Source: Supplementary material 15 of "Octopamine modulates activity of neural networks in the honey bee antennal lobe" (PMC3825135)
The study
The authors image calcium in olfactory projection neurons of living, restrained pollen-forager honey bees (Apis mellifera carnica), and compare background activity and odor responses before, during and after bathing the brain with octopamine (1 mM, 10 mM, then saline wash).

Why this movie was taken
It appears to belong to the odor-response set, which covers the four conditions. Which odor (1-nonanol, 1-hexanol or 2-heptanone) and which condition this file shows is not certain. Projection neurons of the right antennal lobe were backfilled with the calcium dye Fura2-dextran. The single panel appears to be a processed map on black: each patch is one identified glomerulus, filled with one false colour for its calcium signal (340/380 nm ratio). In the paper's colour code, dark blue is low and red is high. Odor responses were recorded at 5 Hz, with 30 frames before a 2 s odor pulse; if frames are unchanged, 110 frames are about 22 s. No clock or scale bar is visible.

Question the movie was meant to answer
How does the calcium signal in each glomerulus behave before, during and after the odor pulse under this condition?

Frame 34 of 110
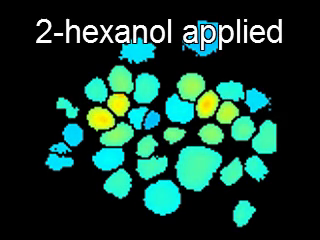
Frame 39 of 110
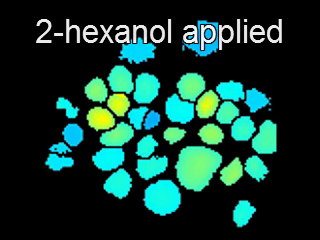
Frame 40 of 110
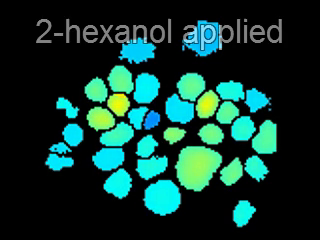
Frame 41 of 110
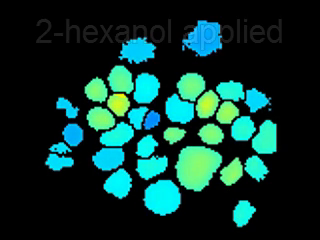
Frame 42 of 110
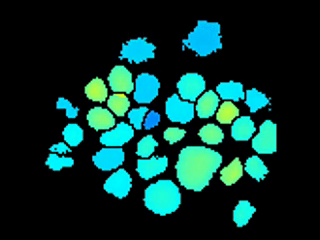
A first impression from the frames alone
One half of a touching pair is suppressed from within the odor pulse, far beyond it, then recovers. Seen: it turns low by frame 34, sinks further by frames 40-42, is darkest around frames 50-56, stays low to about frame 70, and is level with its partner by frames 78-81. The partner hardly changes. Inference: glomerulus-specific inhibition that starts during odor and outlasts it by several seconds, or loss of its resting receptor input. The graded onset and recovery, and the unaffected partner, argue against random noise and against shared light scatter.

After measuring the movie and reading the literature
Odor leaves one glomerulus low for seven seconds
After a two-second puff of odor, calcium in the output neurons of one small unit of the bee's smell centre falls below its resting level and stays low for about seven seconds, in two of five odor movies, a kind of lasting inhibition the paper already mentions.

The projection neurons of a honey bee antennal lobe were imaged while an odor captioned '2-hexanol' was applied under control conditions. Most glomeruli brightened. One small central patch, the lower member of a touching pair, instead went dark.

What is seen: its colour value before odor is 0.329 (SD 0.028). It hardly rises, slides from about frame 34, lies below its whole pre-odor range from frame 41 to 70, reaches 0.200 at frame 56 and is back at baseline by frames 78-92, with a late sag. At 5 Hz the trough outlasts the 2 s pulse by about 7 s. The population stays flat, and of 33 patches none shows a comparable fall and return, though 4 are low and one of them, patch 6, falls as far and stays down. Noise with the measured autocorrelation does not reproduce it; much slower noise would.

Does it repeat? In 2 of 5 odor movies. In 2-heptanone control the same patch again has the deepest trough (z -4.1), but after sharp excitation and with incomplete recovery. In 1-nonanol it dips only during odor, and in the hexanol wash trial it is excited. The captioned hexanol trial in 1 mM octopamine lacks the trough, but its map matches nonanol at r 0.94 and control hexanol at 0.25, so it is probably mislabelled. There is no same-condition repeat and no usable no-odor control.

What is untested is the cause. Synaptic inhibition, lost receptor input and undershoot after the cell's own activity would all look alike here. The 'unaffected partner' is mixed evidence. It shares the patch's fluctuations before odor at about a sixth of the size and has a proportionate trough, so it could be a dim or scattered copy; yet within the hexanol trough the two do not co-vary (r 0.01).

The paper already states that some glomeruli have long-lasting inhibitory responses, and Fig. 3a plots one of about ten seconds for 2-heptanone. It explains calcium decreases by channel closing and shows negative responses fading with octopamine and time, which fits the missing wash trough without proving it. Hexanol time courses are not plotted. A later bee study with 20 trials per odor lists prolonged inhibition after offset, and excitation followed by inhibition, as standard classes (PMC11377060).

The finding is probably real and ordinary. What is left open is whether this patch goes silent after odors regardless of prior excitation; repeated trials, receptor-neuron imaging and GABA blockers would decide.

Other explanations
1) Chance run of slow spontaneous fluctuation: about 12%. For: one trial per odor; at lag-1 0.9 noise would do it in 29% of runs; no no-odor control. Against: measured lag-1 is far lower; same patch is deepest in an independent trial. 2) Movement, bleaching or baseline drift: about 8%. For: patch 6 and 10 sink and stay down; processed patches hide motion. Against: flat population median, recovery at frames 78-92, ratio dye. 3) Display scaling: about 3%. Baseline colour differs between movies (0.20 wash against 0.33-0.36), but within this movie the population is stable. 4) Post-excitatory undershoot in place of inhibition (a mechanism rival, not exclusive with reality of the trough): about even overall; strong in heptanone, weak in hexanol, where excitation before the trough is within noise. 5) Pair is one glomerulus or shares light: leaves the trough intact but removes the 'unaffected partner' argument; mixed evidence.

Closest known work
Nearest: PMC11377060 (opened, passages; eLife 2024). Same: honey bee projection-neuron calcium imaging; lists prolonged inhibition after odor offset (group 2), excitation followed by post-stimulus inhibition (group 5), short excitation turning inhibitory (group 8); almost 50% of responses have prolonged or reversed post-odor activity; post-odor pattern coherent for about 10 s; 20 repetitions per odor. Differs: 5 s pulses, faster imaging. What is left as new: only that one patch in this bee shows a trough after two odors, once excited first and once not. PMC3825135 (source, opened): reports long-lasting inhibitory responses for 2-heptanone; does not plot hexanol traces. PMC1770915 (opened, passages; 2006): bee projection-neuron calcium decreases to odor, abolished by histamine; no multi-second trough in the passages read. PMC5960692 (opened, passages): Drosophila post-odor responses in receptor neurons, projection neurons and Kenyon cells, with negative responses during odor. PMC5457525 and PMC13066794 (abstracts only): separate ON and OFF ensembles, and OFF responses that persist.

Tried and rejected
Common-mode drift: rejected by the population median. Chance: AR(1) surrogates for the patch and for any of 33 patches; rejected at measured autocorrelation, not at 0.9. No-odor control from MOESM17: grayscale, not the ratio, alignment assumed; patch 18 reached only z -1.6, but patch 6 reached -4.2, so large slow excursions do occur there and I do not count it. MOESM14 as a hexanol repeat: its 33-patch odor map correlates 0.94 with 1-nonanol pre and only 0.25 and 0.39 with hexanol pre and wash, while those two correlate 0.83; patch 6 is negative and patch 34 strong, as in nonanol. It is probably a nonanol recording under a hexanol caption (inference; octopamine changing the map is the alternative, but Fig. 3c does not show such a change), so its lack of trough counts neither way. A first segmentation failed on the black last frame (fixed). Two extra decoded folders (other9, other11) were present but not among my five opened movies; I listed file names only and did not use them.

